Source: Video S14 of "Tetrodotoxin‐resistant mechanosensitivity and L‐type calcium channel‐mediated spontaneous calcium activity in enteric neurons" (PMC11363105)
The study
The authors image calcium in the enteric nervous system (ENS) of fetal, newborn and adult mouse gut, apply drugs or mechanical stimulation, and ask what these signals depend on.

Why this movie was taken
It is part of the adult colon tests. An explanted colon from a mouse with the calcium reporter GCaMP6f (Ht-PA::Cre; shown in grey, brighter when calcium rises) is filmed in relation to synaptic block solution (low calcium, high magnesium: 0.25 mM CaCl2, 10 mM MgCl2 in the Methods) and pinching of the gut. GCaMP6f is targeted to neural crest derivatives (neurons, glia, progenitors), but the paper says that in this sample it can also be seen in smooth muscle cells; the two are told apart by shape. Single panel, spinning disk confocal, ×10 objective, 2 Hz acquisition. Printed clock runs from 01:37 to 02:54 (taken as min:s). Scale bar 100 µm. Unsure: when the pinch is made, whether it is inside the field, and whether any frames precede the block.

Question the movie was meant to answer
Under synaptic block, what do calcium signals in the ENS and the smooth muscle do, spontaneously and when the colon is pinched?

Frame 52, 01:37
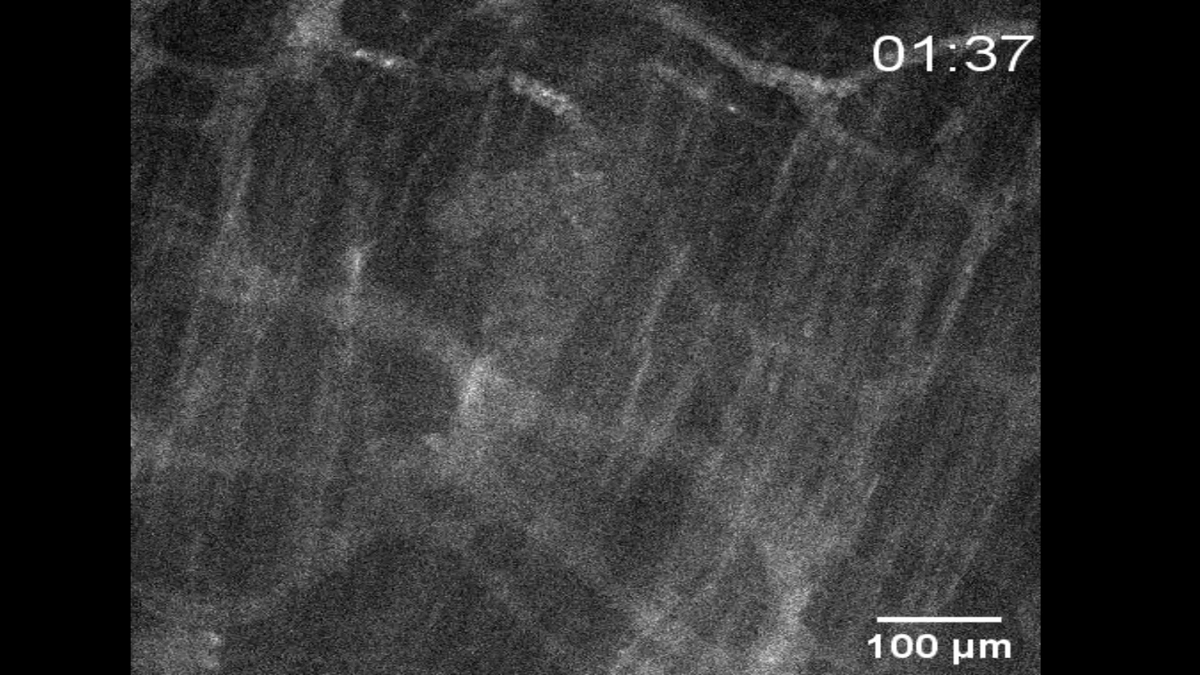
The adult colon wall carries its own nervous system between two muscle layers, and this frame appears to show both partners. The myenteric plexus forms a net of broad, hazy bands that meet at wider nodes, probably ganglia joined by nerve strands of neurons and glia. Fine parallel streaks crossing the net have the shape and shared alignment of smooth muscle cells, which also report calcium in this sample; a single frame cannot say which muscle layer they belong to.

Normally, stretch or pinching excites enteric neurons, which pass the signal through synapses to motor neurons that contract or relax muscle. Muscle also has its own excitability, with calcium entering through voltage-gated channels and pacemaker cells driving it. Low calcium with high magnesium starves nerve terminals of the calcium entry that triggers transmitter release, so activity surviving the block would point to responses intrinsic to individual cells, though the solution could also weaken calcium entry into muscle.

Here GCaMP6f is mostly dim. A few streaks, a ganglion-like node and segments of the strands along one edge stand out, but brightness alone cannot separate raised calcium from dense reporter or better focus. The tissue looks largely quiet, with no recognisable pinch response.

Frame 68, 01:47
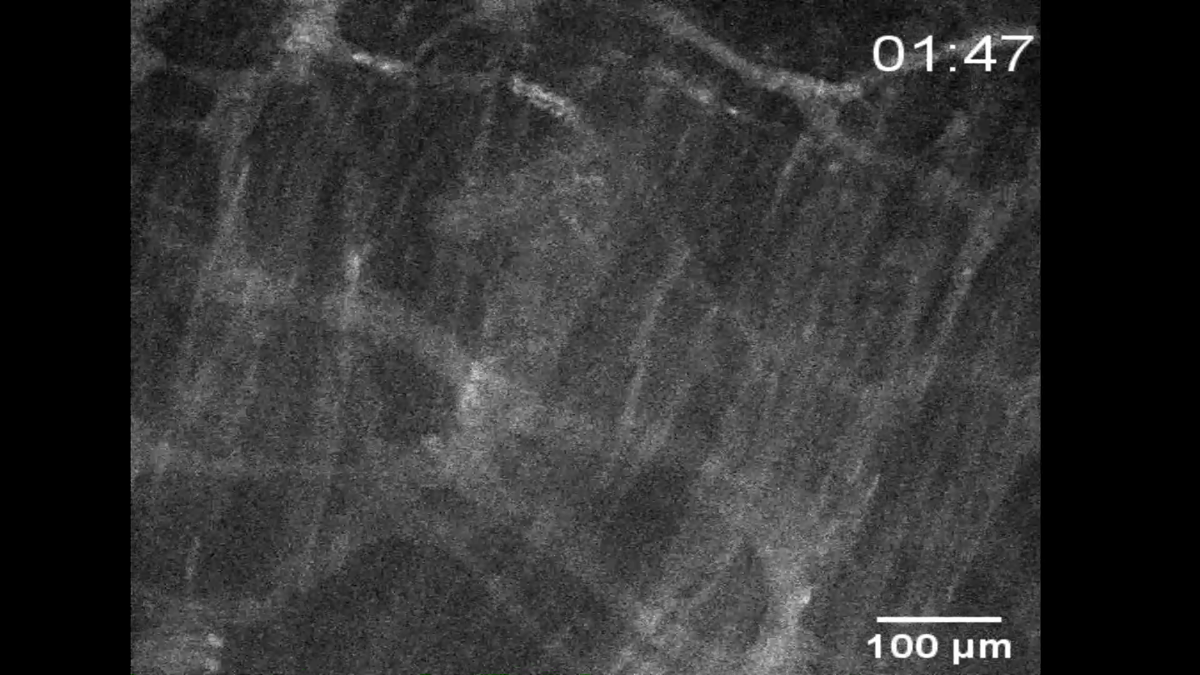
The colon wall stays quiet over these ten seconds: neither the plexus nor the muscle shows a coordinated calcium rise, and the net keeps its shape, so there is no visible contraction and no recognisable pinch response. The bright node and strand segments hold nearly steady. GCaMP6f usually dims within a second or so once calcium falls, so this constancy points to dense reporter, good focus or sustained resting calcium rather than individual bursts of firing.

The only hints of activity are local. A small spot at the edge of the lower ganglion-like node brightens over several seconds, perhaps a single cell, and one or two muscle-like streaks on the opposite side stand out slightly more without recruiting their neighbours. These changes are close to the noise. This looks quieter than an ordinary resting colon: in the study's unblocked adult colon, single plexus cells flash within any ten seconds. The quiet therefore fits a block that is already acting, although the ganglia here are hazier, so weak flashes would be harder to see.

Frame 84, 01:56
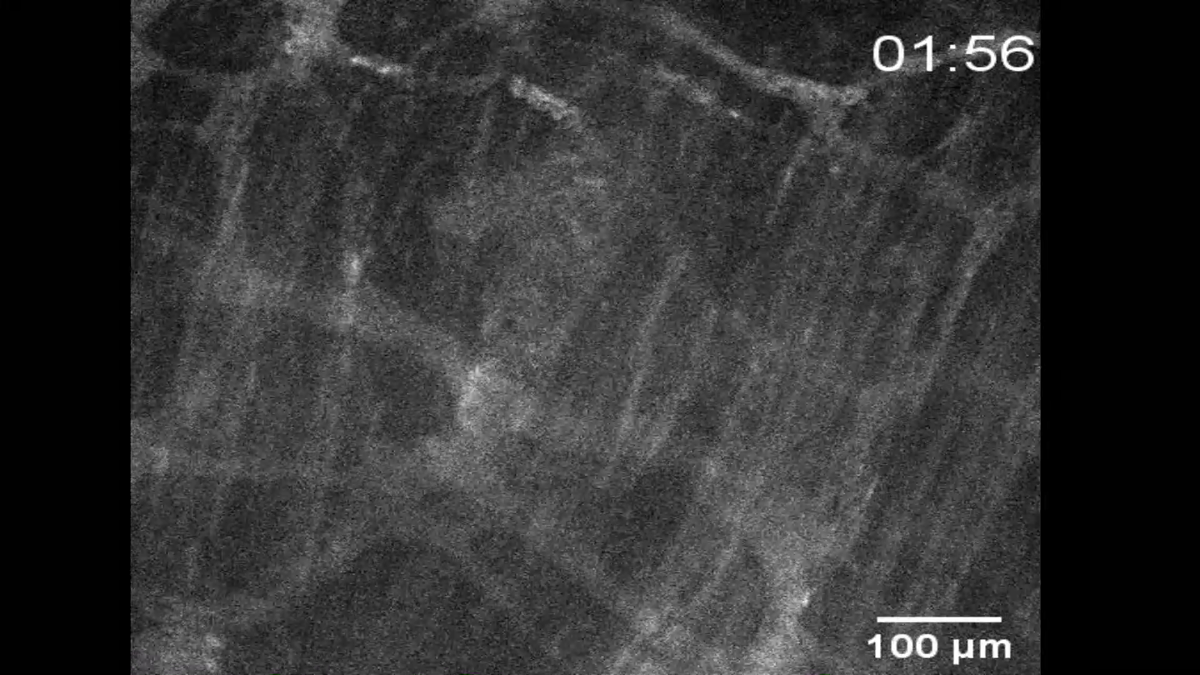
The colon wall stays at rest, with no calcium wave crossing the plexus or muscle and no visible contraction. The muscle-like streaks vary only at noise level, with no spread to neighbours. The middle ganglion-like node looks a little broader and more even by the end, but a small focus shift could do this as easily as a weak calcium rise; the wall is drifting slowly, by 1-2 µm over this interval.

The small spot on the lower node persists for these nine seconds, so my earlier hint of activity there is better read as a steadily bright cell or process than as a burst.

About 20 seconds of quiet is informative for muscle: pacemaker cells along the inner edge of the mouse colon's muscle fire calcium transients about 15 times a minute and pace the muscle beside them (PMC7806270), so some activity might have shown here. Low calcium may be limiting its entry into muscle. Colonic motor complexes are typically minutes apart, so their absence says little, but the lack of single-cell flashes, common in the study's unblocked adult colon, suggests the neurons are unusually quiet too. Nothing yet suggests a pinch.

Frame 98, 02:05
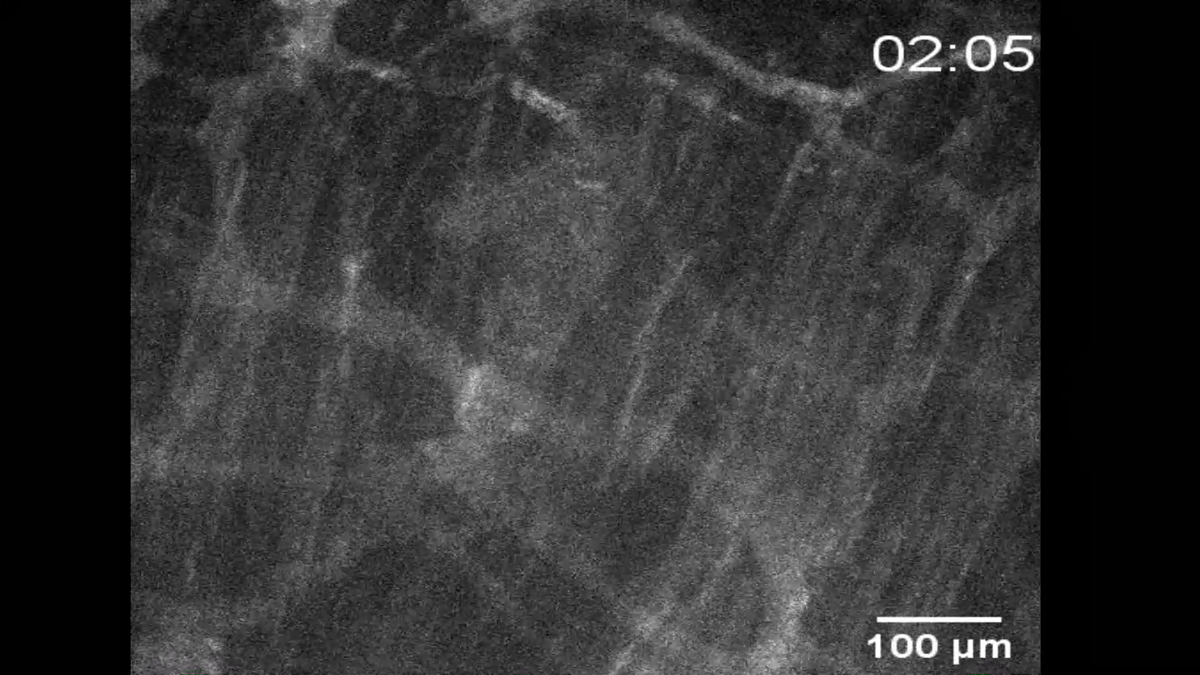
The colon wall remains at rest: no calcium rise spreads through the plexus or the muscle, and the net and muscle streaks hold their spacing, so no contraction or pinch response is visible. The muscle-like streaks vary only within the noise. In the last second the slow drift quickens slightly, by 1-2 µm, which is too small and uniform to suggest local contraction.

The small spot on the lower node weakens for a few seconds but remains visible. One short bright segment of strand near the upper ganglion-like node also dims gradually over several seconds. That is slower than GCaMP6f decay after brief neuronal firing; a small change in focus as the wall drifts is the simplest explanation, while a slow fall in calcium in a glial cell or neuron is possible.

Nearly 30 seconds of quiet gives a useful baseline for a later pinch. The study's unblocked adult colon shows many single-cell flashes over such a span, so this fits synaptic block with reduced calcium entry into muscle, but does not prove either.

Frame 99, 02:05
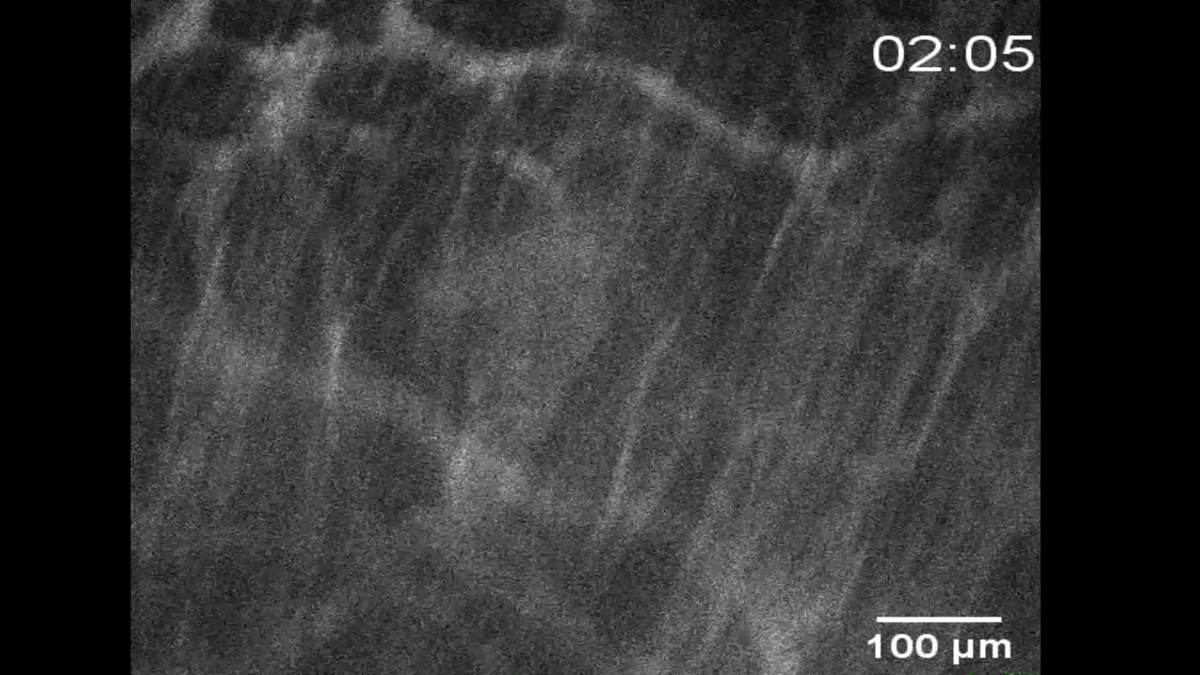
The colon wall is displaced almost as one sheet, probably pulled by the pinch, which would be outside the field. Within the same clock second, the ganglion-like nodes, strands and muscle-like streaks all shift together by about 50-60 µm, mainly along the streaks' long axis. The spacing between nodes barely changes, so this stretch of wall is carried along more than it is shortened. A local contraction should draw the nodes closer together, usually with raised muscle calcium, and neither is clear here. A contraction elsewhere, or movement of the dish, could also drag the tissue.

No new GCaMP6f rise stands out in plexus or muscle. The short bright strand segment dims and the upper strand looks more continuous, but tilting through the focal plane could explain both. If this is the pinch, the tissue has just received its mechanical stimulus. Calcium rises over the next seconds could then reveal cells that respond directly to deformation, without synapses, though muscle-to-muscle spread would remain possible.

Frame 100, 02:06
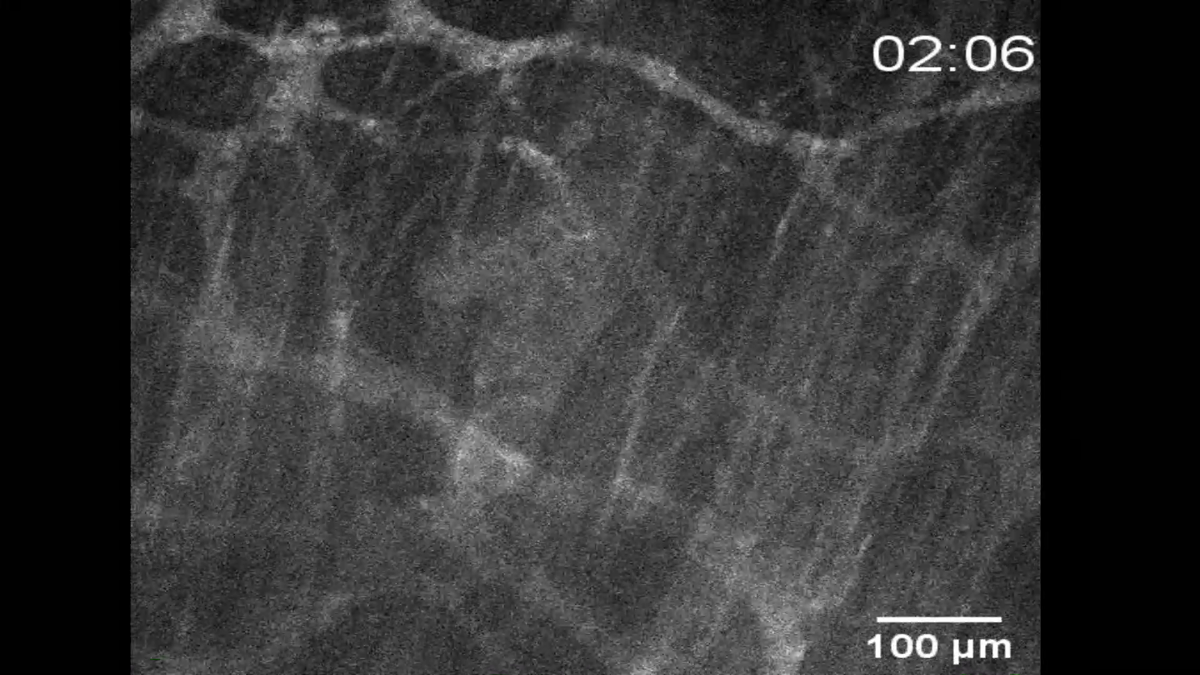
The colon wall springs partly back after being displaced, and one small spot in the myenteric plexus brightens, the first change that looks like a calcium response. The nodes and strands return by roughly 10-12 µm toward their starting place, a fraction of the jump. The net keeps its layout, with distances between landmarks only 1-2% longer than before, so there is no local contraction and only slight stretch.

Most of the plexus simply comes back into focus: the upper strand sharpens, and a fine curved process becomes clearer trailing from the thick segment below it. The middle ganglion-like node behaves differently. At one corner a spot about 30 by 12 µm, the size of a cell or short process, is now some 40% brighter than before the pull, while the rest of the node stays level. Its neighbours do not brighten with it, so refocusing alone is a poor explanation, although tilt could have brought a bright cell into view.

If the pull was the pinch, one neuron, glial cell or process may have answered within a second. The muscle shows no distinct rise beyond a faint, even brightening shared by the whole field.

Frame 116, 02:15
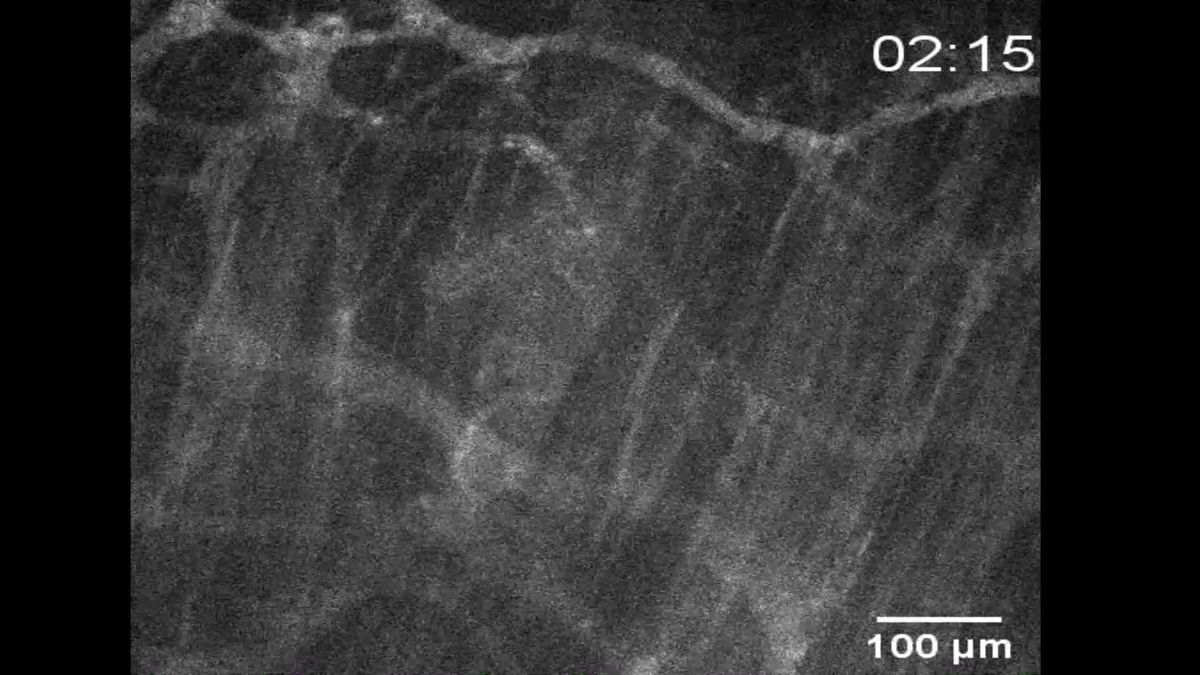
The colon wall settles in its new position while the spot at the corner of the middle ganglion-like node fades, so the one likely calcium response to the pull is local and brief. The spot dims smoothly from 02:06, roughly halving its excess every one to two seconds, and is back at its earlier level by about 02:11, while the rest of the node stays nearly level. The wall eases back another 2-4 µm and has stopped moving by about 02:08, with the strands still sharp, but the spot goes on fading. That timing favours falling calcium over a focus shift.

In another study of mouse colon, about 15% of myenteric neurons fired when their ganglion was deformed, and low calcium with high magnesium did not stop them (PMC3388088). A single mechanosensitive neuron or its process would therefore be a reasonable reading, though a glial cell is also possible.

No calcium rise spreads to other ganglia or to muscle, and node spacing holds, so the response neither recruits the network nor produces contraction. That fits blocked transmission, but weak stretch here could also explain why only one site answered. The wall stays about 40 µm from its starting place and is either still held or has slipped.

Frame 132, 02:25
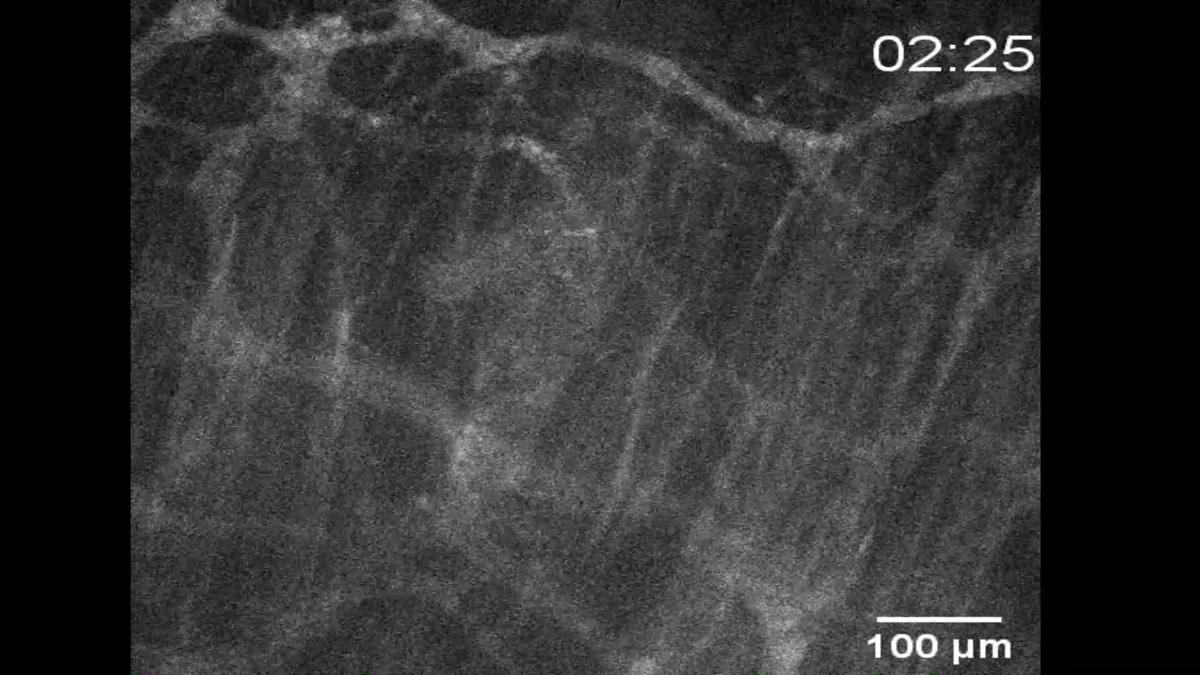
The colon wall stays quiet: by about 20 seconds after the pull, neither the plexus nor the muscle shows a spreading calcium rise. The nodes hold their positions and spacing to within a micrometre or so, so the tissue is neither contracting nor springing back, and it is probably still held or resting in a new place.

The corner of the middle ganglion-like node that brightened after the pull stays at its resting level, so that response was a single brief event rather than the start of repeated firing. The short, thin line at the far end of the fine curved process stays visible, lying across the muscle-like streaks. It was there before the pull too, and its steady brightness suggests a constantly bright nerve or glial process rather than a cell responding to the stimulus. Muscle-like streaks vary only within the noise.

If the pull was the pinch, a delayed response, such as a slow glial or muscle calcium wave, has not reached this region. That fits blocked transmission and limited calcium entry, though the stimulus may simply have been weak here.

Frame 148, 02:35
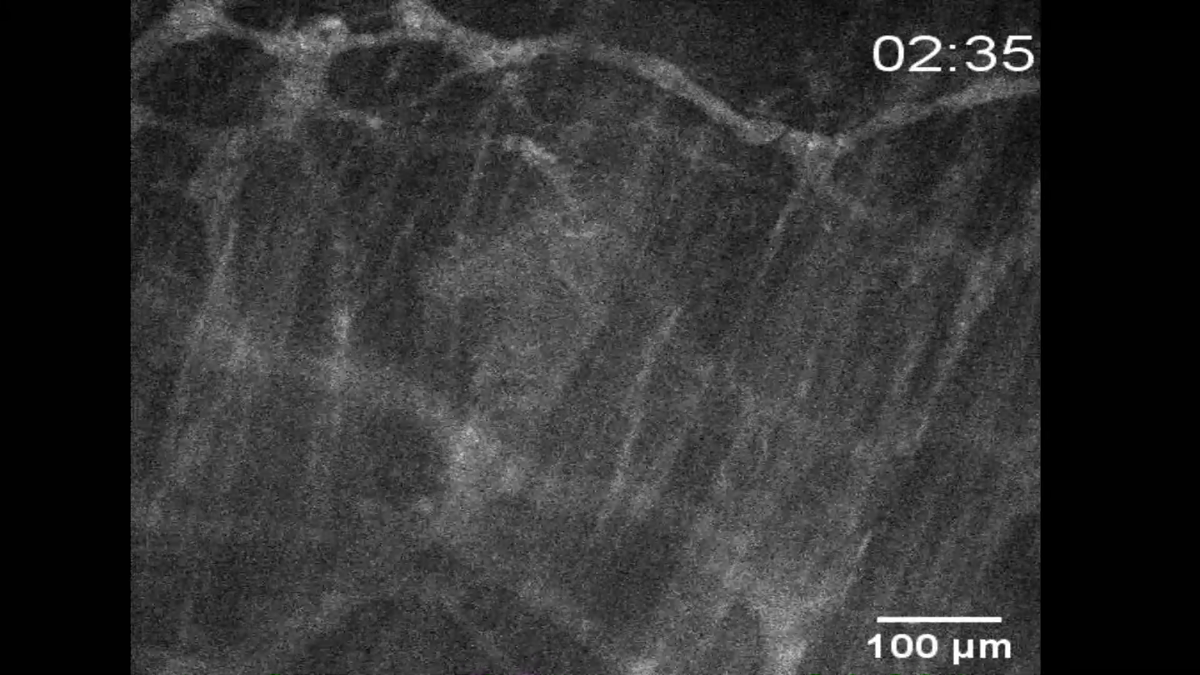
The colon wall remains quiet, now about 30 seconds after the pull: no calcium rise spreads through plexus or muscle, and the nodes and strands keep their spacing, so the tissue neither contracts nor relaxes back. It creeps by only 1-2 µm, in the direction of the pull.

The short line at the end of the fine curved process keeps nearly the same brightness relative to its surroundings, so it gives no evidence of firing. The corner of the middle ganglion-like node that responded after the pull does not flare again. Rapidly adapting mechanosensitive neurons fire during the change in shape rather than the hold (PMC3388088), so silence in wall that is no longer being moved quickly is what such a cell would show. Muscle-like streaks vary only within the noise.

The quiet before and after the pull is now of similar length and looks alike, so the displacement left no visible lasting change in excitability. This fits a block that limits both transmitter release and calcium entry into muscle. Weak strain here remains another reason why so little responded.

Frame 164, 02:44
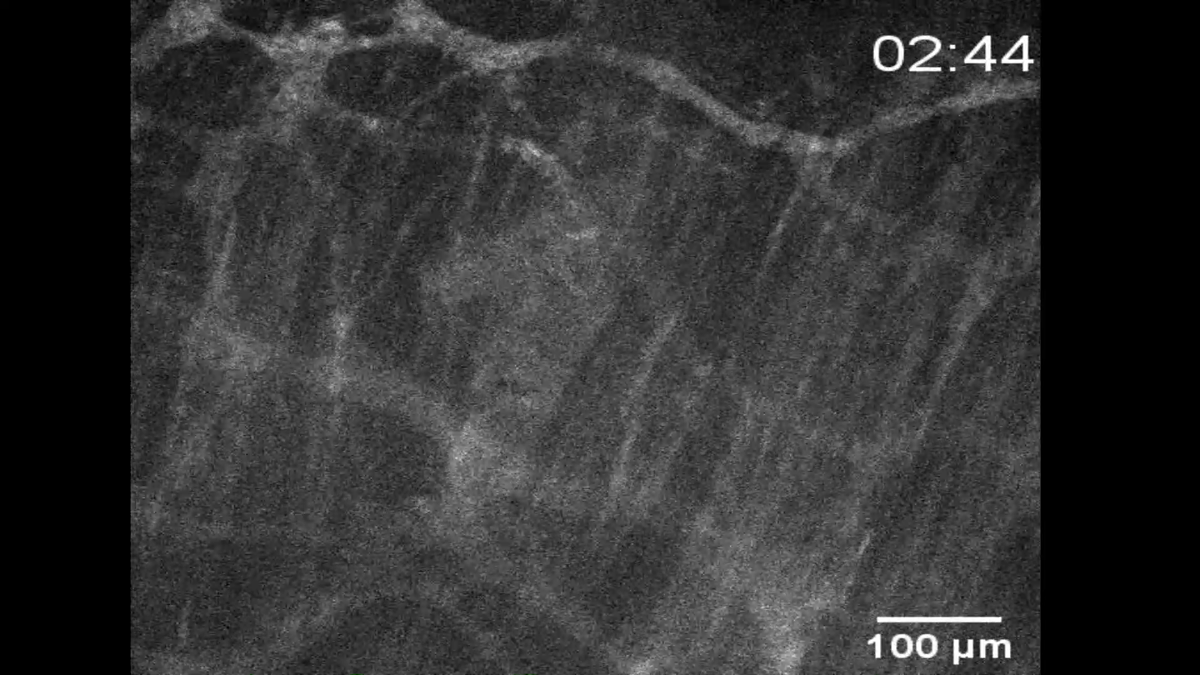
The colon wall stays quiet for another nine seconds, about 40 seconds after the pull: no calcium rise spreads through the plexus or muscle, and the nodes and strands keep their spacing, so the tissue neither contracts nor springs back. The short line at the end of the fine curved process remains steady, as a constantly bright process would, and the node corner that responded after the pull stays at rest.

One streak runs straight into the stub below a node on the upper strand, and another, wider streak forks. Both have kept these connections since before the pull. The shapes suit fine nerve bundles, which in gut often run parallel to the muscle cells they supply. My earlier notes may therefore have counted some nerve or glial processes as muscle, so the quiet of these streaks says less about muscle alone. Blocked transmission still fits, but is not proven.

